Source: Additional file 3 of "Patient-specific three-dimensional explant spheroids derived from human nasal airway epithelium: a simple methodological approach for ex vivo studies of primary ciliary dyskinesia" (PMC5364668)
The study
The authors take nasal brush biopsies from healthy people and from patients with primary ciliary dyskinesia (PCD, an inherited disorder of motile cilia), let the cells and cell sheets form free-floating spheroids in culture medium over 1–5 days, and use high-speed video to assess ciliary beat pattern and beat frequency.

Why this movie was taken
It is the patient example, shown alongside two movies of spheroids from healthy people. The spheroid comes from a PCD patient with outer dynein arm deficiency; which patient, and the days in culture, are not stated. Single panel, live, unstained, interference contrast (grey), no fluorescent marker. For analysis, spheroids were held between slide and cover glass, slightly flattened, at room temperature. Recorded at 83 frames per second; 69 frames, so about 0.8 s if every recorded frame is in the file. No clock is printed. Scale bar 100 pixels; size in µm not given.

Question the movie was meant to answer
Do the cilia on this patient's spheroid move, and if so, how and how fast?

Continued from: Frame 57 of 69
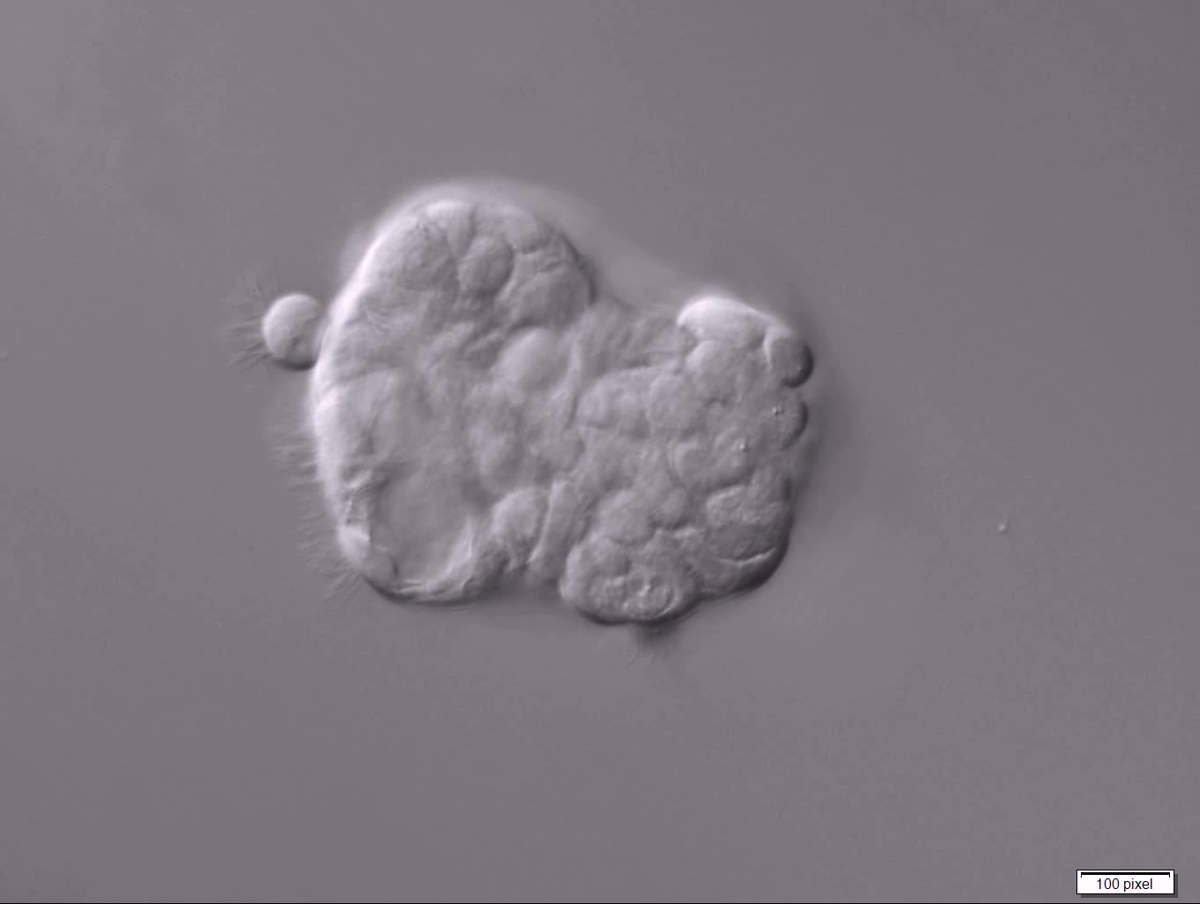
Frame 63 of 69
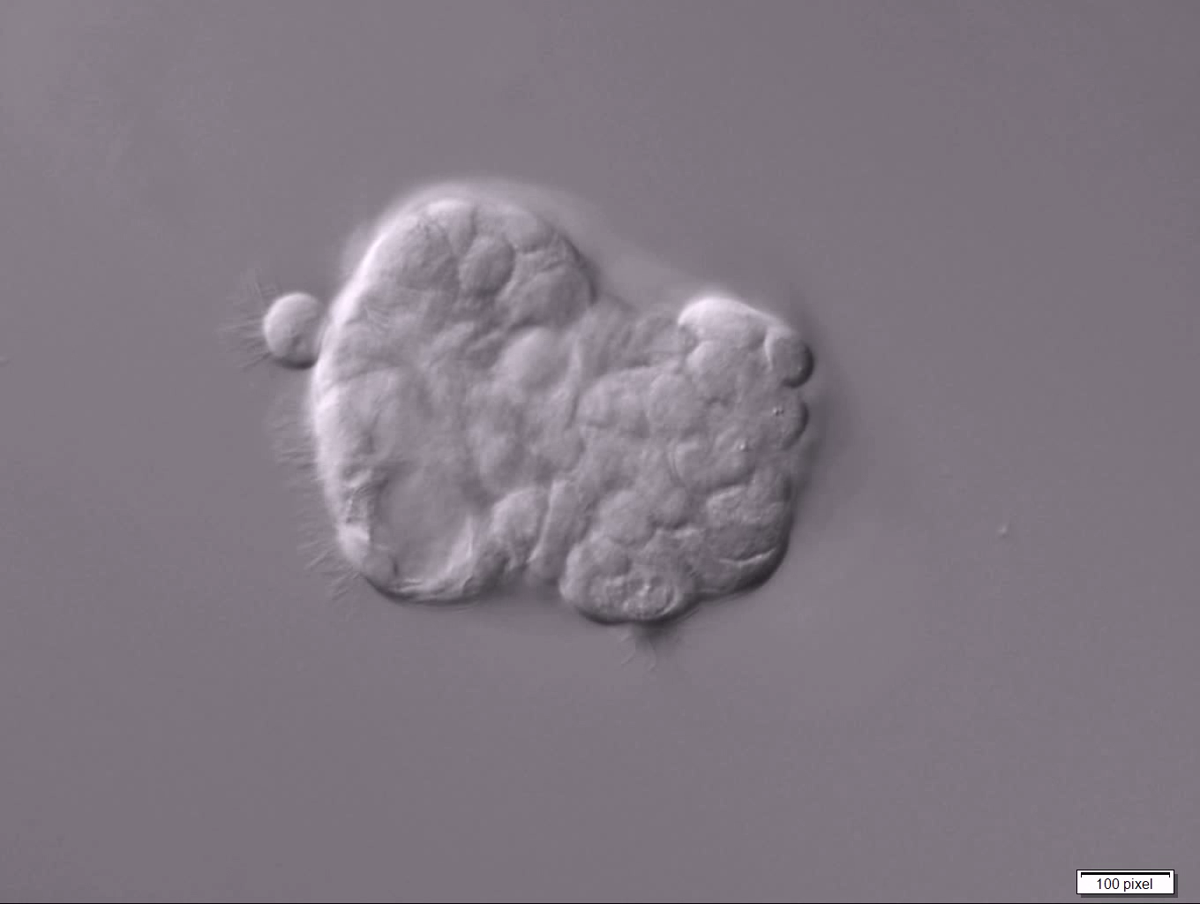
The smaller lobe's tuft holds its extended phase and then starts to sweep again. Over about 72 ms its two hooked shafts lengthen while standing well out from the cell, tips pointing toward the larger lobe, and only at the end does a short shaft begin to lean along the cell surface. The two main shafts are seen in every exposure, so one cilium can be followed through a long part of its excursion. This extended phase lasts much longer than the lift that preceded it.

Near the end the spheroid turns by more than a tenth of a degree in one frame step, taking the attached cell away from the flank's lower end, as in its earlier sharp swing. The flank cilia rearrange throughout, and on one exposure the mid-flank shafts look longer. Such a swing could reflect a momentary excess of ciliary thrust, but no particular patch can be shown to cause it.

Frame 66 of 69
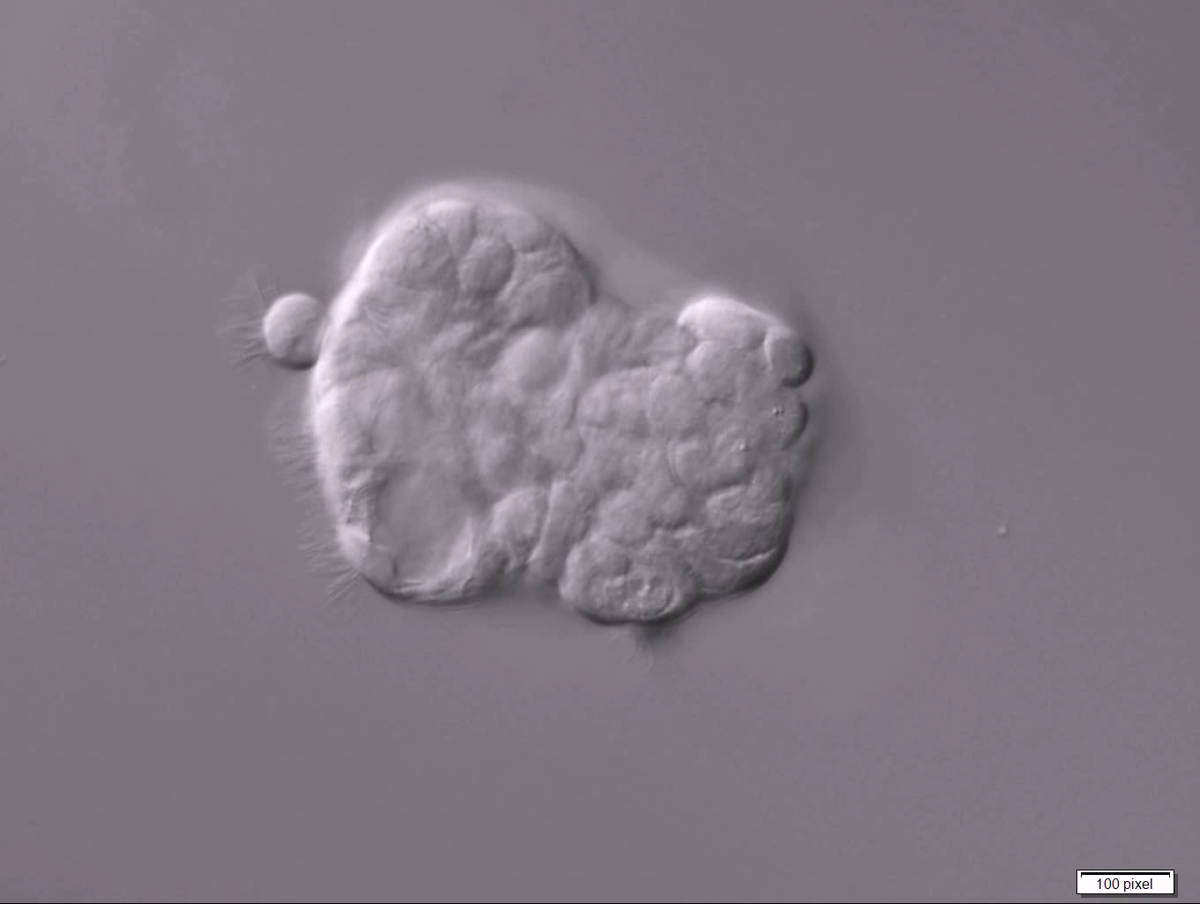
The smaller lobe's tuft continues its sweep toward the larger lobe. Over about 36 ms the short shaft that had begun to lean grows longer along the cell surface, while the two hooked shafts remain extended and grow fainter. The cilia of the tuft therefore move in sequence rather than all together, with one leading its neighbours into the leaning posture. Residual dynein force remains the likely driver.

The spheroid stays turned through most of this interval and begins to swing back at the end, carrying the attached cell with it, so the gathering of that cell's lower shafts is partly body movement. The flank cilia rearrange at each exposure. The longer mid-flank shafts and the reappearing splayed lowest ones show that no part of the fringe is lost, but not how long a cycle lasts.

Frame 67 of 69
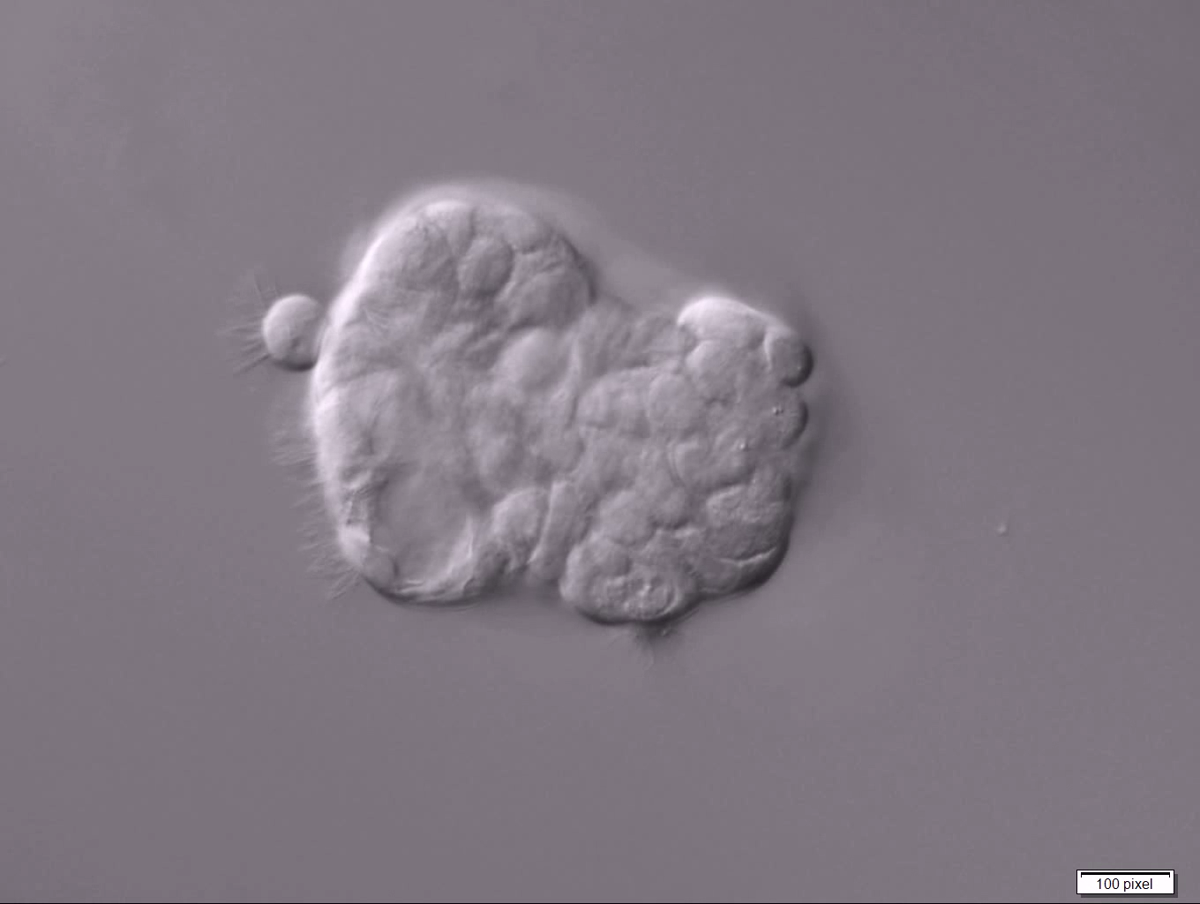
The spheroid makes its largest single swing, turning by about 0.2° across one frame step, about 12 ms, and carrying the attached cell about 2% of its diameter toward the flank's lower end. The attached cell's lower cilia change sharply at the same time, becoming longer and straighter, and this remains after the body's movement is allowed for. Cilia and body may thus be coupled here: the stroke could push the body, or the jerk could bend the cilia.

The mid-flank cilia change less than in most steps, while the lower fringe changes strongly and curves more toward the lobe's lower end. The swing therefore does not come with an unusual stroke of the whole flank.

Under the smaller lobe the bright point near the tuft's base returns, about 0.23 s after its last onset. Three intervals of 0.20–0.23 s now support a beat near 4.4–4.9 per second.

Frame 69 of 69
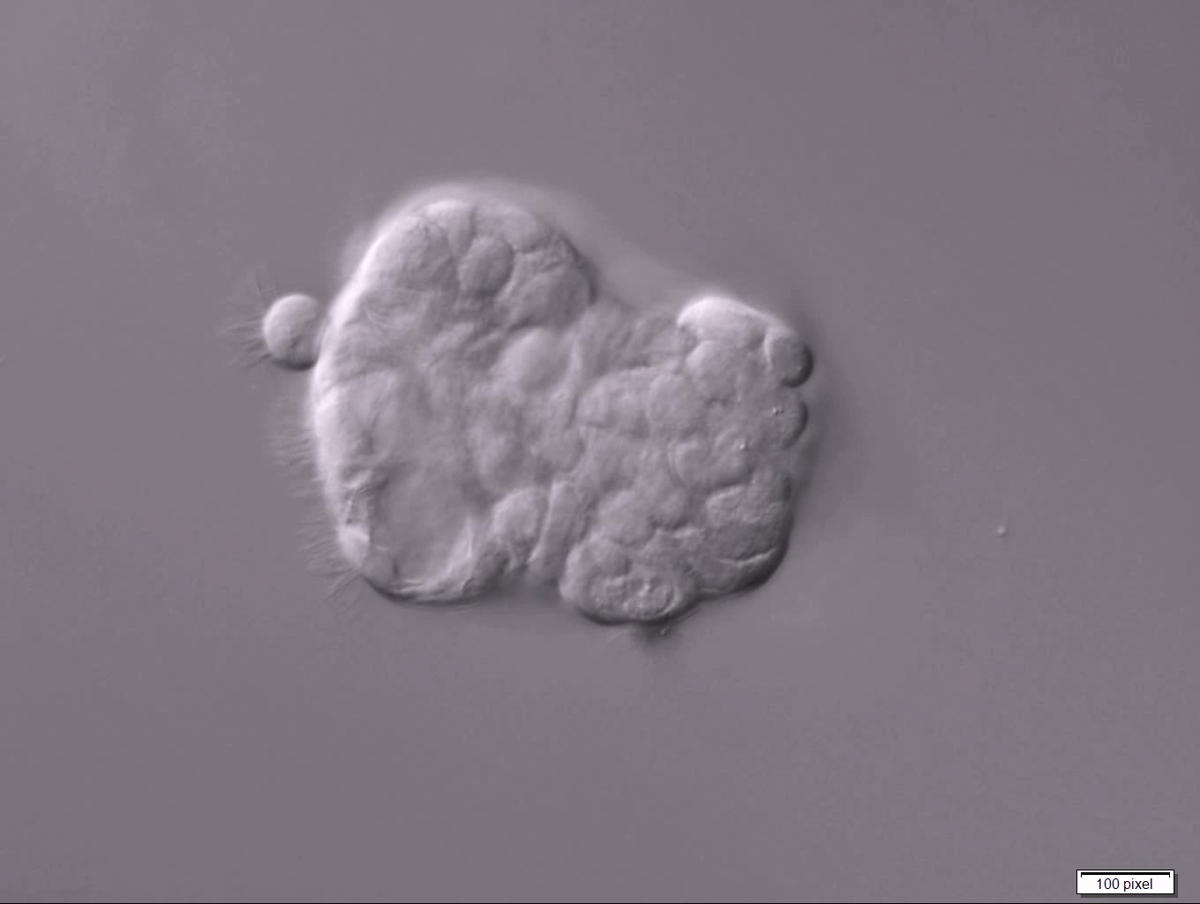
The smaller lobe's tuft ends in its leaning posture: over about 24 ms its outstanding hooked shafts fade and one curved shaft lies toward the larger lobe, with the bright point near the base still present. The tuft has therefore repeated its slow beat to the end of the recording. The spheroid swings most of the way back and the attached cell's lower shafts lose some of their straight reach as it does. The flank cilia rearrange again at both exposures, ending as separate shafts.

The cilia in all three patches therefore move despite the outer-arm deficiency. The tuft beats at about 4.4–4.9 per second, judged from its recurring postures, while the flank moves too fast for this frame rate to give a frequency. Inner dynein arms, and any outer arms that remain, probably supply the force. Unequal speeds between patches would probably hinder mucus clearance, but neither transport nor the coordination of the fast flank was measured.

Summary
This nasal epithelial spheroid carries cilia that still bend vigorously although the patient is deficient in outer dynein arms. Inner arms, and any outer arms that remain, probably supply the force. The ciliated patches move throughout about 0.82 s, at different speeds.

The larger lobe's flank cilia are fastest: the mid-flank pattern is unrelated from one exposure to the next, about 12 ms apart, in every part of the movie. The smaller lobe's tuft is slow enough to follow. Its cilia lean along the cell surface toward the larger lobe, lift as a fan, stay extended with hooked tips, then lean again. They are leaning near 0.2, 0.5–0.6 and 0.8 s and extended near 0.35–0.45 and 0.65–0.75 s. A bright point near the tuft's base returns at intervals of 0.20–0.23 s. The attached rounded cell's lower cilia bend in small steps from start to end, while its long upper ones change less. The whole spheroid rocks by up to about 0.4°, most sharply near 0.42 and 0.80 s, and carries the attached cell by up to about 4% of its diameter.

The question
The movie answers the question partly. Yes, the cilia move, in all three patches. In the tuft the beat is a sweep between a leaning and an extended posture, near 4.4–4.9 per second: the base point appears at frames 13, 30, 48 and 67, and the tuft's whole pattern best matches itself after 18 frames, or 0.22 s. On the flank the frequency is unresolved, because no shaft can be followed between frames and no posture recurs above chance. Look-alike postures there give no rate. The attached cell's cilia show no clear period either. All times assume 83 frames per second with none dropped. In cultured cells with a partial outer-arm defect, cilia beat at about 6 per second against 16 in controls, measured at 37 °C (PMC8835943), so the slow tuft fits an outer-arm defect; the fast flank is not what complete loss would predict. In the study's healthy, non-rotating spheroid, part of the fringe shows a regularly returning pattern, but that file repeats frames, so rates cannot be compared. Stroke amplitude and fluid transport were not measured.

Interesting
1. Cilia of one patient run at very different speeds within one spheroid. Residual dynein may differ between cells, or the sparse tuft may be easier to follow than the crowded flank, where a small movement already scrambles the pattern. I am sure that the apparent speeds differ, unsure of the cause. Faster video and staining for outer-arm proteins in the same cells would test this.

2. The spheroid rocks as one body, the two halves turning together. Ciliary thrust may drive it, which would mean that these cilia still push fluid, but vibration or flow between the glasses could also turn it. The rotation is clear; its cause is tentative. Tracking a non-ciliated aggregate in the same chamber, or stopping the cilia, would help.

3. A particle far out in the medium wanders by less than a quarter of a cilium's length and ends close to where it started. The bending may drive little net flow, but the particle is distant and may lie outside any flow field. I have low confidence in a transport defect from this alone. Tracer beads near the cilia, in patient and healthy spheroids, would test it.

